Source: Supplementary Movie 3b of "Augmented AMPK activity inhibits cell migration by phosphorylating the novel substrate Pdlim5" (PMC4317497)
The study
The authors ask how AMPK, an energy-sensing kinase, affects cell migration and the actin cytoskeleton. They use cultured mouse cells, including vascular smooth muscle cells and embryonic fibroblasts (MEFs), with drugs that activate AMPK.

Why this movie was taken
It is one of four scratch-assay movies comparing wild-type MEFs with MEFs lacking both AMPK alpha subunits (AMPKα1-/-α2-/-), each without or with the AMPK activator AICAR (1 mM). The caption places this one among the AICAR-treated movies; from the panel order it should be wild-type MEFs, but no label in the frames confirms this. Cells on collagen-coated glass were scratched with a pipette tip. The movie is a single, label-free differential interference contrast (DIC) view, with no fluorescent marker. Images were taken every 5 min for 8 h in total; the file repeats many frames. No clock or scale bar is visible.

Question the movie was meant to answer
How do the cells at and behind the scratch edge move over 8 h with AICAR present, in speed and direction?

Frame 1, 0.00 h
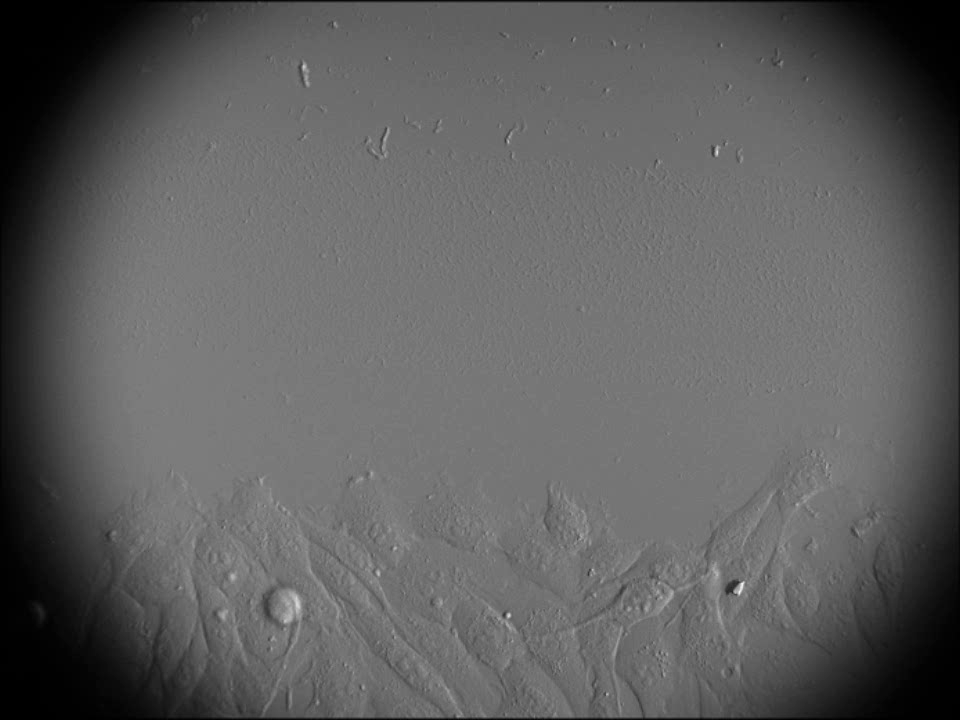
A sheet of fibroblasts has just lost its neighbours on one side, and the cells along the cut now border bare, collagen-coated glass. Fibroblasts normally respond by polarising: Rac1 and Arp2/3 drive branched actin growth that pushes out a flat lamellipodium, integrins grip the collagen, and myosin II pulls the cell body and tail forward. Cells behind can follow as space opens. AICAR enters cells and is converted to ZMP, an AMP mimic that activates AMPK, so the film asks whether a low-energy signal changes how fast and how straight these cells move. If these are wild-type MEFs, as the panel order suggests, they have AMPK to respond with; ZMP also has other targets, which is why the knockout comparison matters.

At this moment the front is ragged and the gap is empty apart from remnants, probably of scraped cells. Several edge cells already spread thin, ruffled margins onto the glass, so protrusion has probably begun, though a single frame cannot show whether they are advancing. Behind them, long cells lie packed and overlapping, many pointing roughly toward the gap. One cell is rounded up on the sheet, perhaps in mitosis or detaching. No cells from the opposite edge are visible.

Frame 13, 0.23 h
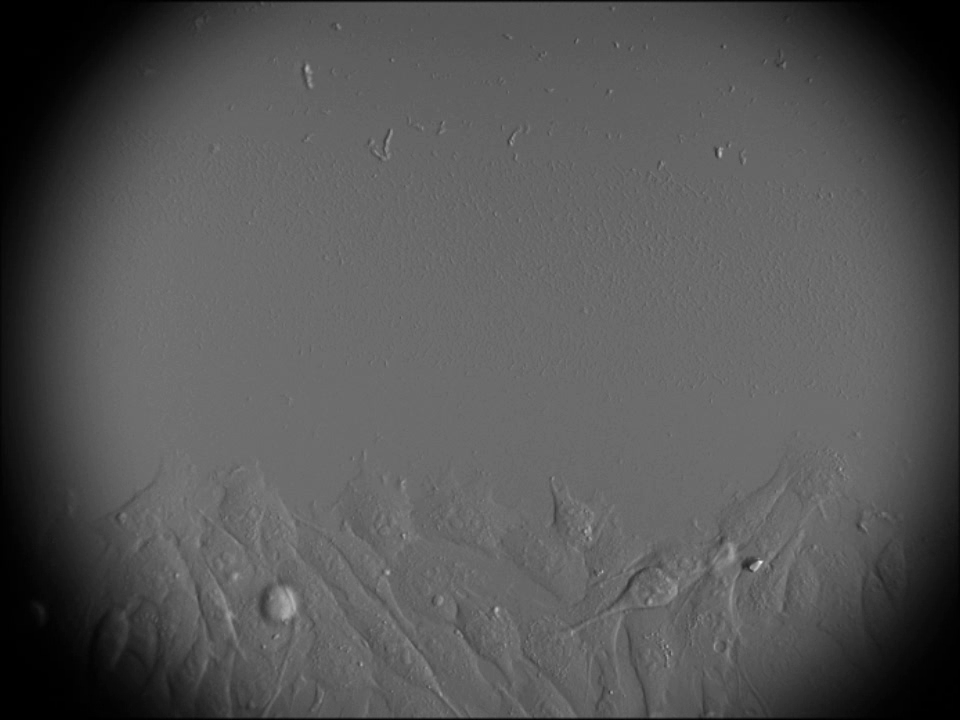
The edge cells are now crawling: several on the left and centre of the front have moved their margins a short way onto the glass within about 14 minutes, so the protrusion I called probable is real, though still only a small fraction of a cell length. The advance is uneven. Broad ruffled fronts are becoming narrower, pointed fronts with concave sides, most clearly in the central edge cell, whose blunt front drew out into a spike. Probably actin growth is persisting at a few adhered points while myosin II pulls in the margin between them; DIC cannot show either directly.

Behind the front on the right, one cell has become more compact and spindle-shaped with a long trailing process, and a particle on the cells nearby moved gapward, probably carried by a cell. The rounded cell stays round without dividing, so mitosis remains possible. It is too early to judge speed or persistence, or to attribute any of this to AICAR.

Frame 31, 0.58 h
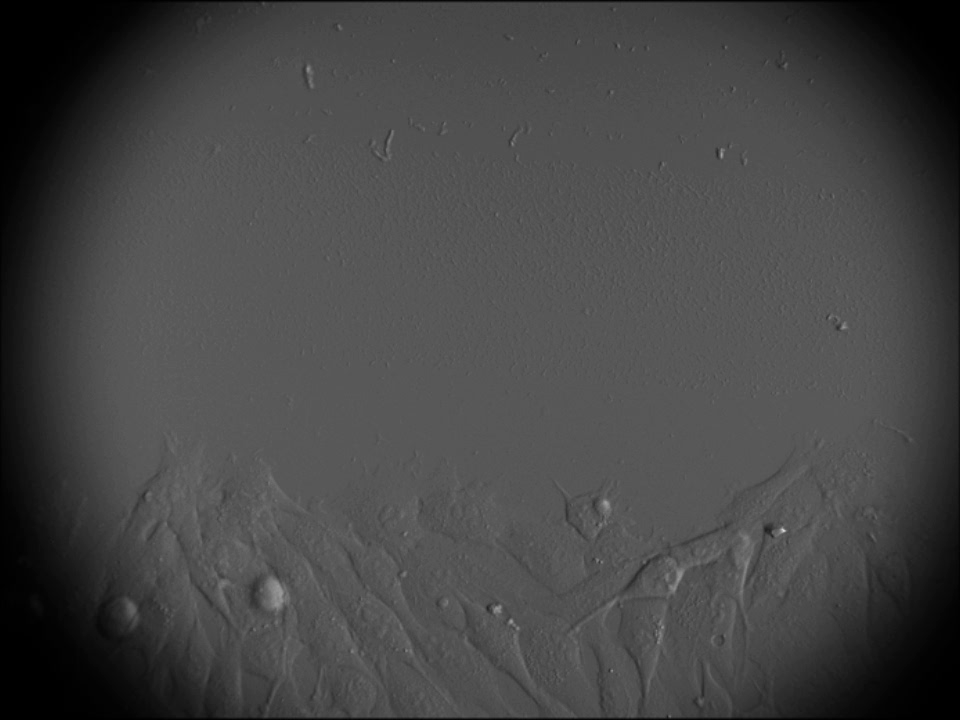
The edge cells are gaining little ground because protrusion and retraction nearly balance. The leftmost lead cell has crept slightly farther onto the glass, while its neighbour first narrowed, then put out a new pointed, ruffled front. The central edge cell has not advanced: its spike shortened and re-formed, and the body then shrank into a compact form with a rounded bulge and thin spikes. The spike I read as persistent protrusion was therefore not stable. The spikes are now probably retraction fibres, left where adhesions hold while myosin II pulls in the margin. The bulge may be a bleb or early rounding.

On the right, the spindle-shaped cell and its neighbour have lined up into a taut, curved strand, and the particle beside them has moved further gapward.

Behind the left front, a second, initially oval cell has rounded into a sphere, as in mitotic entry, though detachment is possible. The first round cell remains undivided. Weak net advance would fit an AICAR effect, but early spreading after a scratch can look the same.

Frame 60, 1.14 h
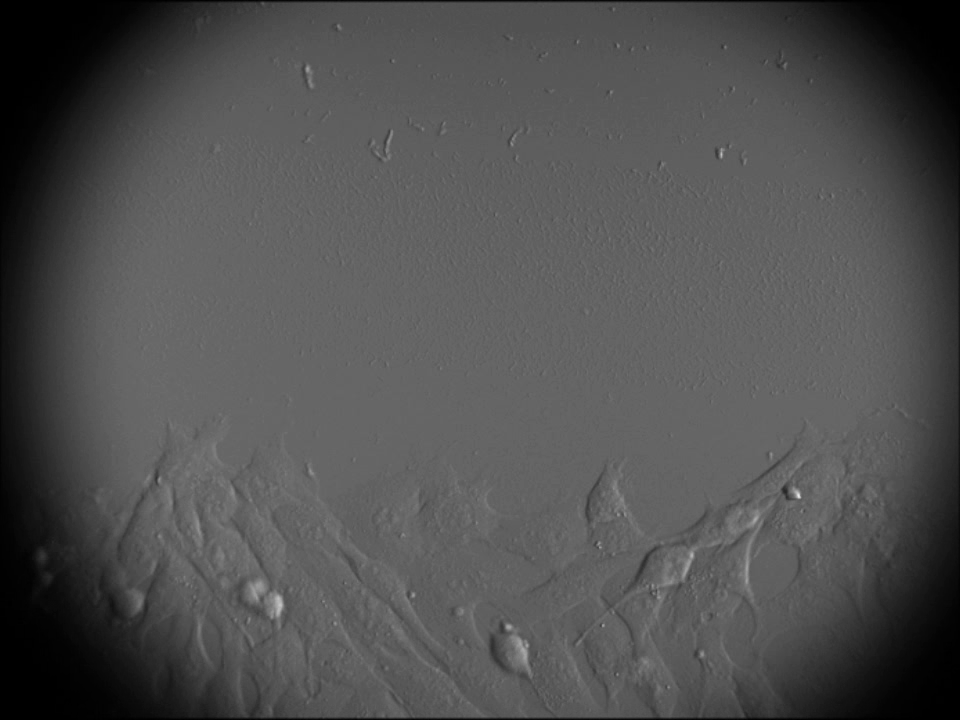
Two cells behind the left front are finishing mitosis, which settles the earlier question: their rounding was division, not detachment. The cell that rounded second divided first: it was elongated and blebbing by about 0.8 h and was two cells by about 0.9 h, and one daughter is already flattening while the other is still round. The first round cell blebbed at about 0.9 h and pinched into two about 7 minutes later. An actomyosin ring probably made both cuts, so cytokinesis still works with AICAR present. Farther right behind the edge, a spindle-shaped cell has drawn in to a rounded body with a tapering tail, probably entering mitosis.

At the front, protrusion now slightly outpaces retraction. The left lead cells crept forward with jagged margins, and the central edge cell lost its bulge and stretched a narrow, ruffled front into the gap, so the bulge was probably a bleb rather than rounding. The right-hand strand and its particle also shifted gapward, while a rounded opening appeared between cells behind it. Net advance remains a fraction of a cell length.

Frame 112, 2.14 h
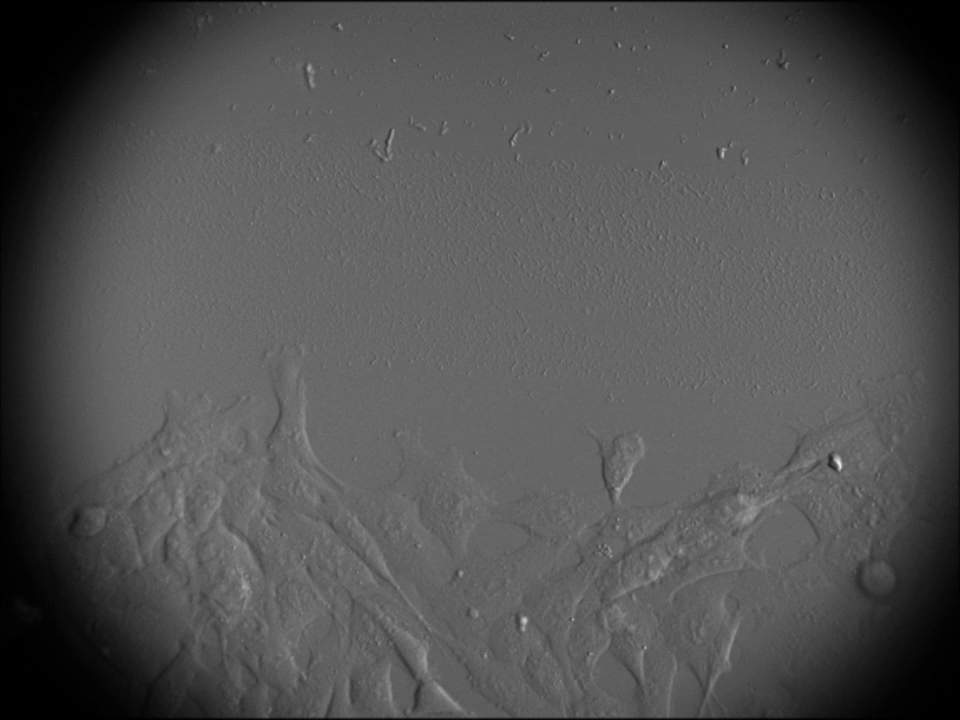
The front is now splitting into a few leaders while most edge cells still gain little ground. The second lead cell on the left has driven a narrow column well past its neighbours, mostly after about 1.6 h, ending in a splayed tip. Its concave flanks suggest actin growth confined to the tip while myosin II pulls in the sides. The broad neighbouring front has crept only slightly. The central edge cell has moved its body forward into a club shape, tethered to the sheet by a thin tail. Forward movement is therefore outpacing rear release, probably because of lingering adhesions.

Behind the front, division continues. The earlier daughters respread within roughly half an hour. The tailed round cell was two bodies by about 1.35 h, and both then flattened. Deep behind the left front, a spindle-shaped cell thickened from about 1.5 h and cleaved by about 1.95 h without becoming a sphere; its daughters are already long and low again. A cell rounded at the right since about 1.6 h is probably in mitosis. The right-hand strand and particle still drift gapward, and gaps persist or open behind the front, so the sheet is not advancing as one unit. Without the matched movies, none of this can be assigned to AICAR.

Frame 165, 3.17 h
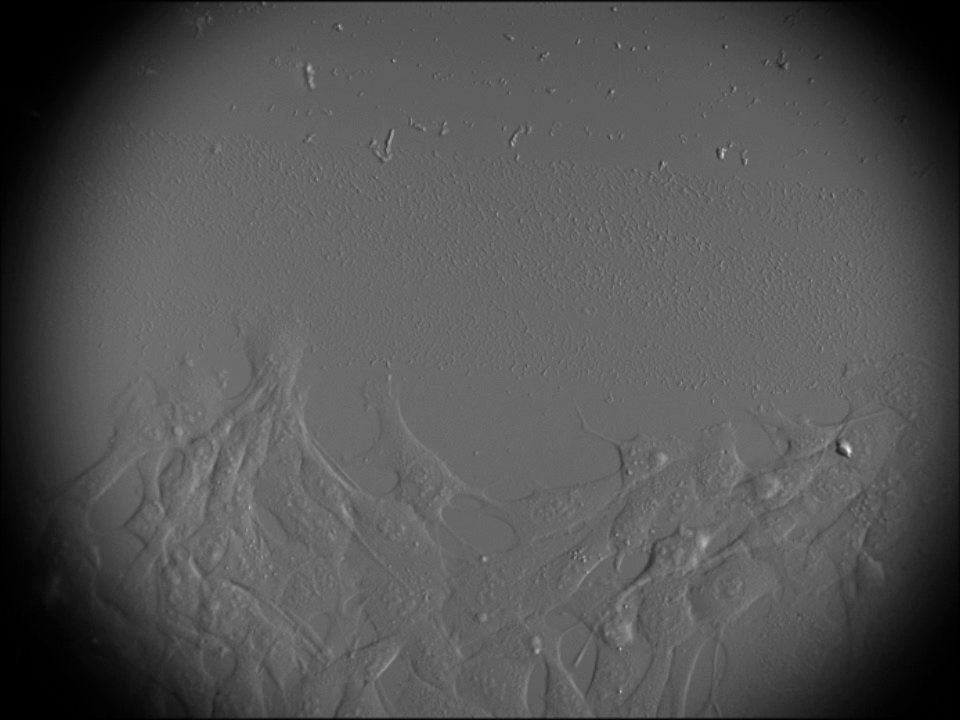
The followers are now catching up with the leaders, so the front advances more broadly, though still unevenly. On the left, the narrow column has inched forward and broadened its tip, while long cells behind have converged and aligned on it as a stream. They are probably guided by open space, neighbour contact and tension, which DIC cannot separate. The broad front beside it has also advanced, and the next cell to its right has drawn a ruffled margin into a tall, pointed process.

The central club-shaped cell has stalled: by about 2.5 h it flattened into a triangle with a long thin side process, and neighbours then spread up around it. The sheet absorbed it before its tail visibly released. On the right, spreading cells sealed the rounded opening by about 3.0 h, although the central gap persists and another has opened at the far left.

The round cell on the right pinched into two spheres by about 2.4 h and its products are flattening, confirming mitosis. Migration and division thus continue with AICAR present; whether either is slowed needs the untreated movie.

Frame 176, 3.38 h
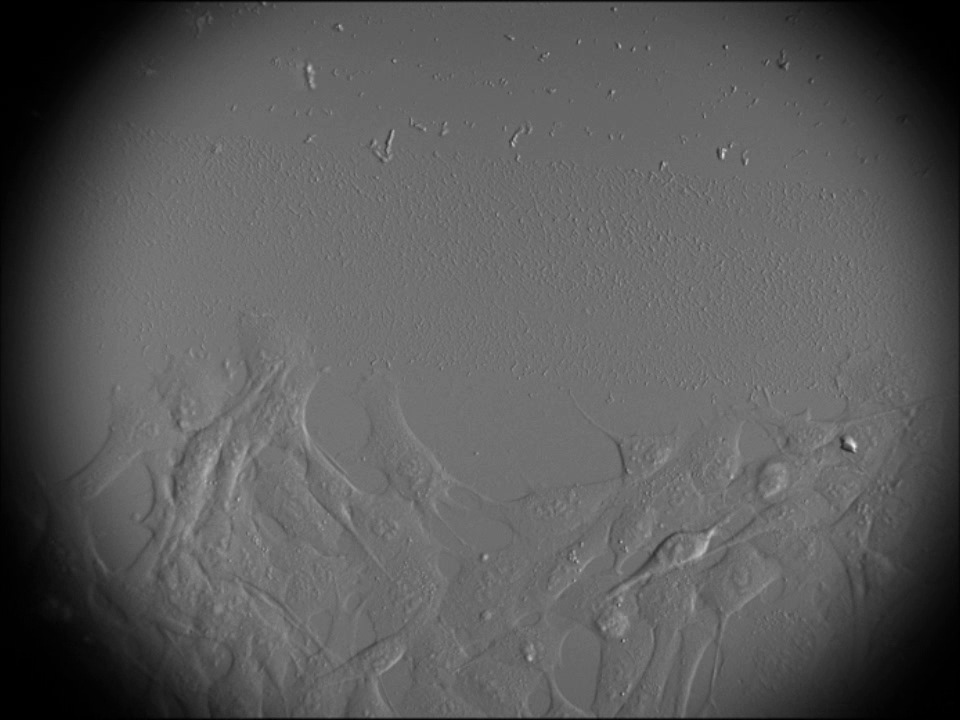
The follower cells on the left are closing up behind the leader. Long cells that lay side by side have merged into a thicker, tighter bundle running into the column's tip, and the tip's thin margin has fanned out and edged slightly farther onto the glass. The followers are probably sliding along one another under actomyosin tension, using the leader's path. A small focus change may exaggerate their thickness.

The front beside it is still spreading a ruffled margin, with its granular cell body following, whereas the leftmost cell's margin has drawn in a little. The next cell to the right has turned its tall, pointed process into a blunter, flatter front with little net gain, so here too a point was temporary.

Behind the right front, one cell is becoming oval and sharply outlined, possibly entering mitosis. Its neighbour farther back has narrowed into a thick spindle with tapered ends, which could be contraction before moving or early rounding. The central gap remains open.

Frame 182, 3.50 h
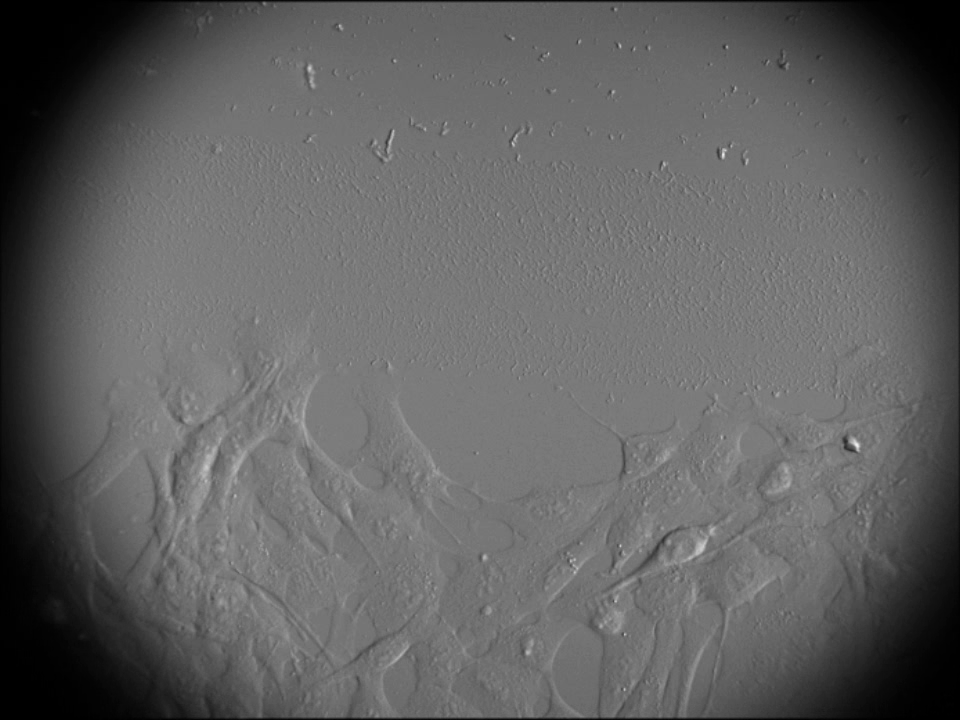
The edge cells are mostly remodelling their margins here, with little net gain. The leftmost cell, whose margin had drawn in, has pushed out a broad, rounded, ruffled front again, so that retraction was temporary and Rac-driven actin growth has probably restarted. The leader's thin tip has changed outline without clearly moving farther, while the followers behind it stay tightly bundled and the spiky side margin of one has drawn in against them, probably by myosin II contraction.

To the right of the column, the cell with the blunt front has met its neighbour across the base of the bay between them, leaving a small opening behind the contact. Such bridges could help close the sheet, if they last. An edge cell on the right has also raised a ruffled point into the gap.

The oval cell behind the right front has become more angular rather than spherical, which weakens the case for mitosis; the spindle-shaped cell has not rounded either. The central gap persists with a rounder outline.

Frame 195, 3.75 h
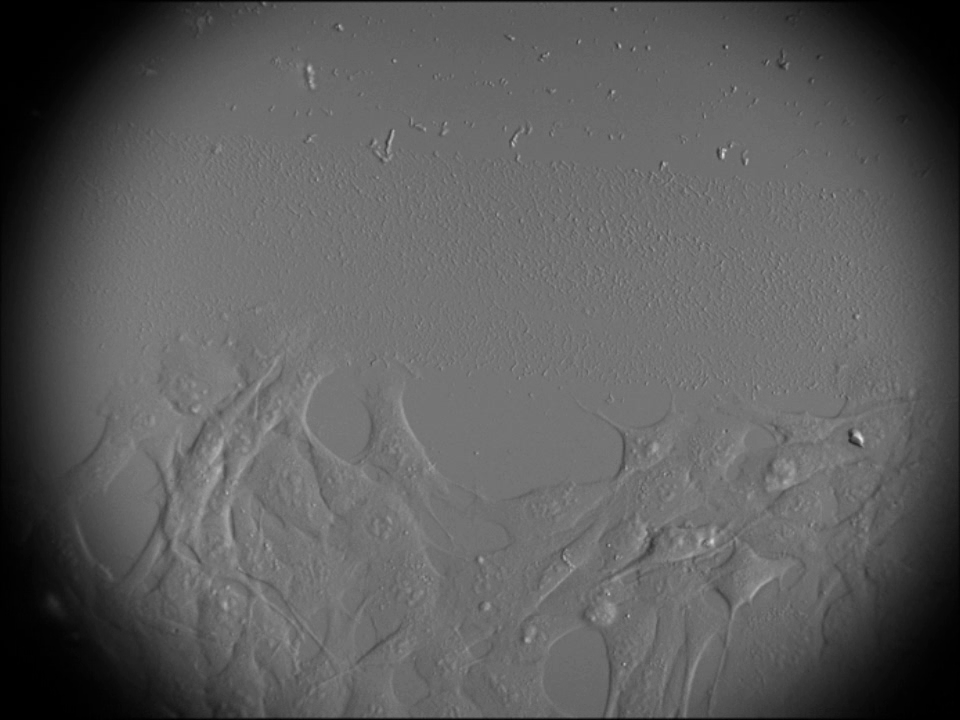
The edge cells are consolidating their contacts more than gaining ground. The bridge between the column and the blunt-fronted cell has held, and the small opening behind it has closed, so this contact is sealing the sheet locally. The bay ahead remains open with smooth, concave sides, which suggests actomyosin tension along its margins. Left of the column, the ruffled front keeps spreading around its granular body, while the bundled followers shift slightly toward the gap.

On the right, the ruffled point at the edge has subsided, another short-lived protrusion. Behind it, the thick spindle-shaped cell stayed raised until about 3.63 h and then flattened, and the nearby oval cell also lost its sharp outline. Neither divided, so the mitosis I had suggested is now unlikely; both were probably contracting temporarily. Their broad neighbour has instead drawn into a compact, pointed star, probably by myosin II pulling against lingering adhesions. Farther back, a cell has become more spherical, making it a new candidate for mitosis, though detachment is possible.

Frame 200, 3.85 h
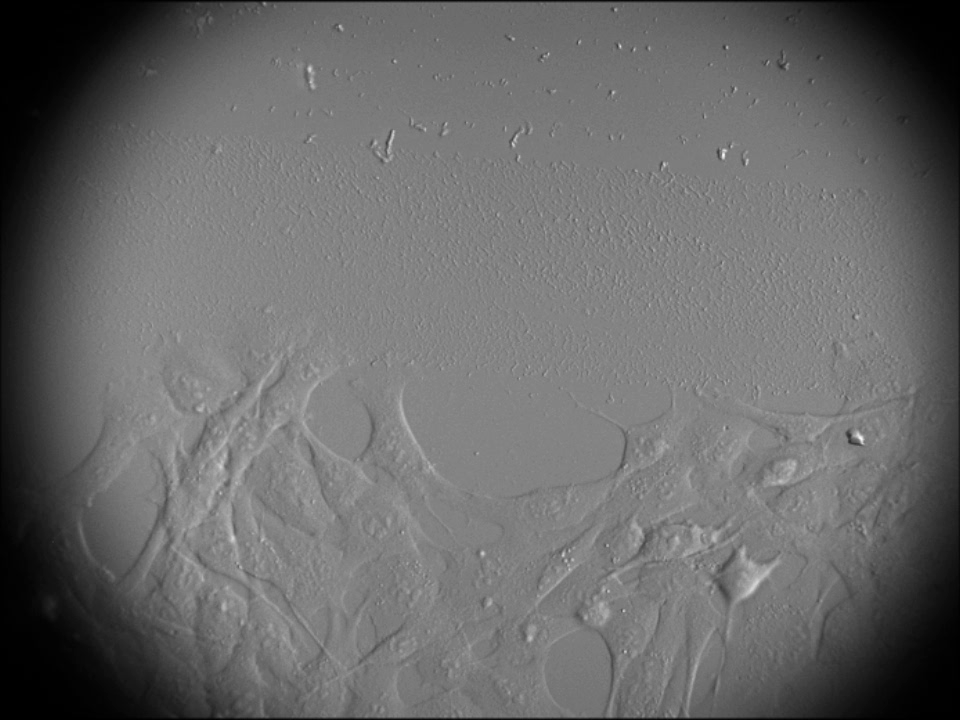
The star-shaped cell behind the right front is still contracting. It has pulled into a smaller, thicker body with short spikes toward the gap and a thin, taut tail behind, as if myosin II were drawing in the cytoplasm while a few adhesions hold. It could be entering mitosis, but two neighbours with similar shapes flattened without dividing, and this cell is still angular and anchored. The round cell farther back looks less smooth and spherical, which weakens my mitosis suggestion for it.

The front itself has gained almost nothing in these six minutes or so. The leader's followers remain bundled, though their outlines look lower and less separate, so they may be relaxing or spreading over one another; a slight focus shift could contribute. The cells around the bays keep smooth, concave margins and the new bridge holds, consistent with tension being borne along these edges rather than with active closure. The leftmost gap also stays open.

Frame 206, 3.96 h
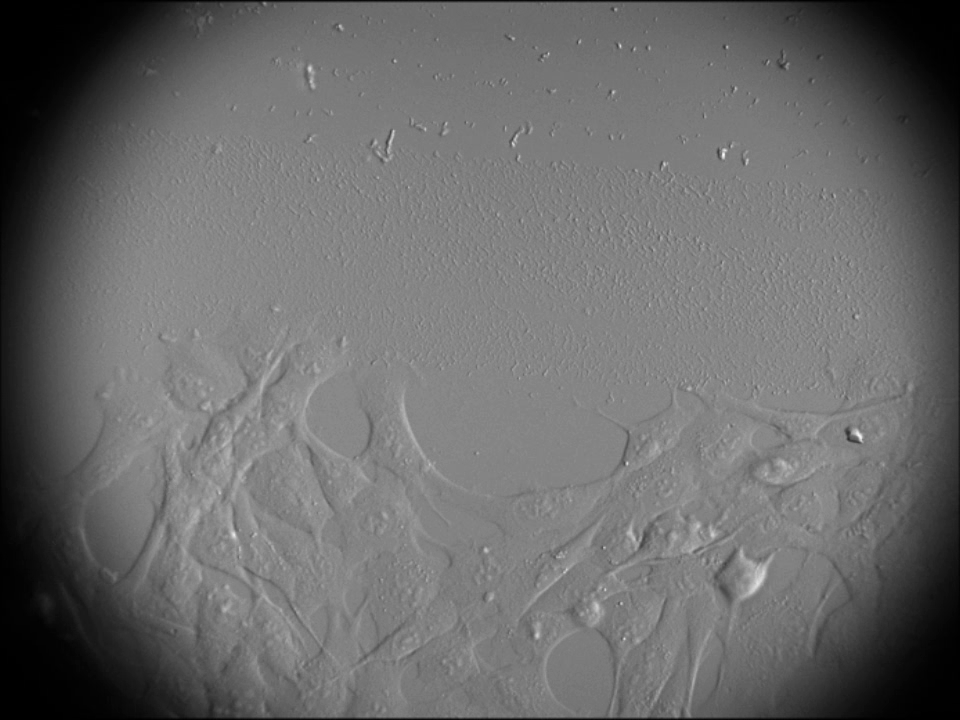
The star-shaped cell behind the right front keeps contracting while staying anchored. Its body has become thicker and more compact, its gapward spikes have shortened, and its tail still holds, so myosin II is probably shrinking it faster than its adhesions release. A smooth, apparently cell-free area now shows more clearly beside it, bordered by a neighbour's thin margin, which suggests that its retraction is opening the sheet. It remains angular, so mitosis is possible but not shown. The oval cell nearer the edge is sharply outlined again but has not become spherical, so its shape is fluctuating rather than settling.

At the front, several cells are ruffling without clearly advancing: small raised folds have appeared on the left margins and beside the leader's tip, and an edge cell on the right has sharpened into a ruffled point. Actin is probably still being assembled there, but weak adhesion may let the new margin lift back. The bridge and concave bays are unchanged.

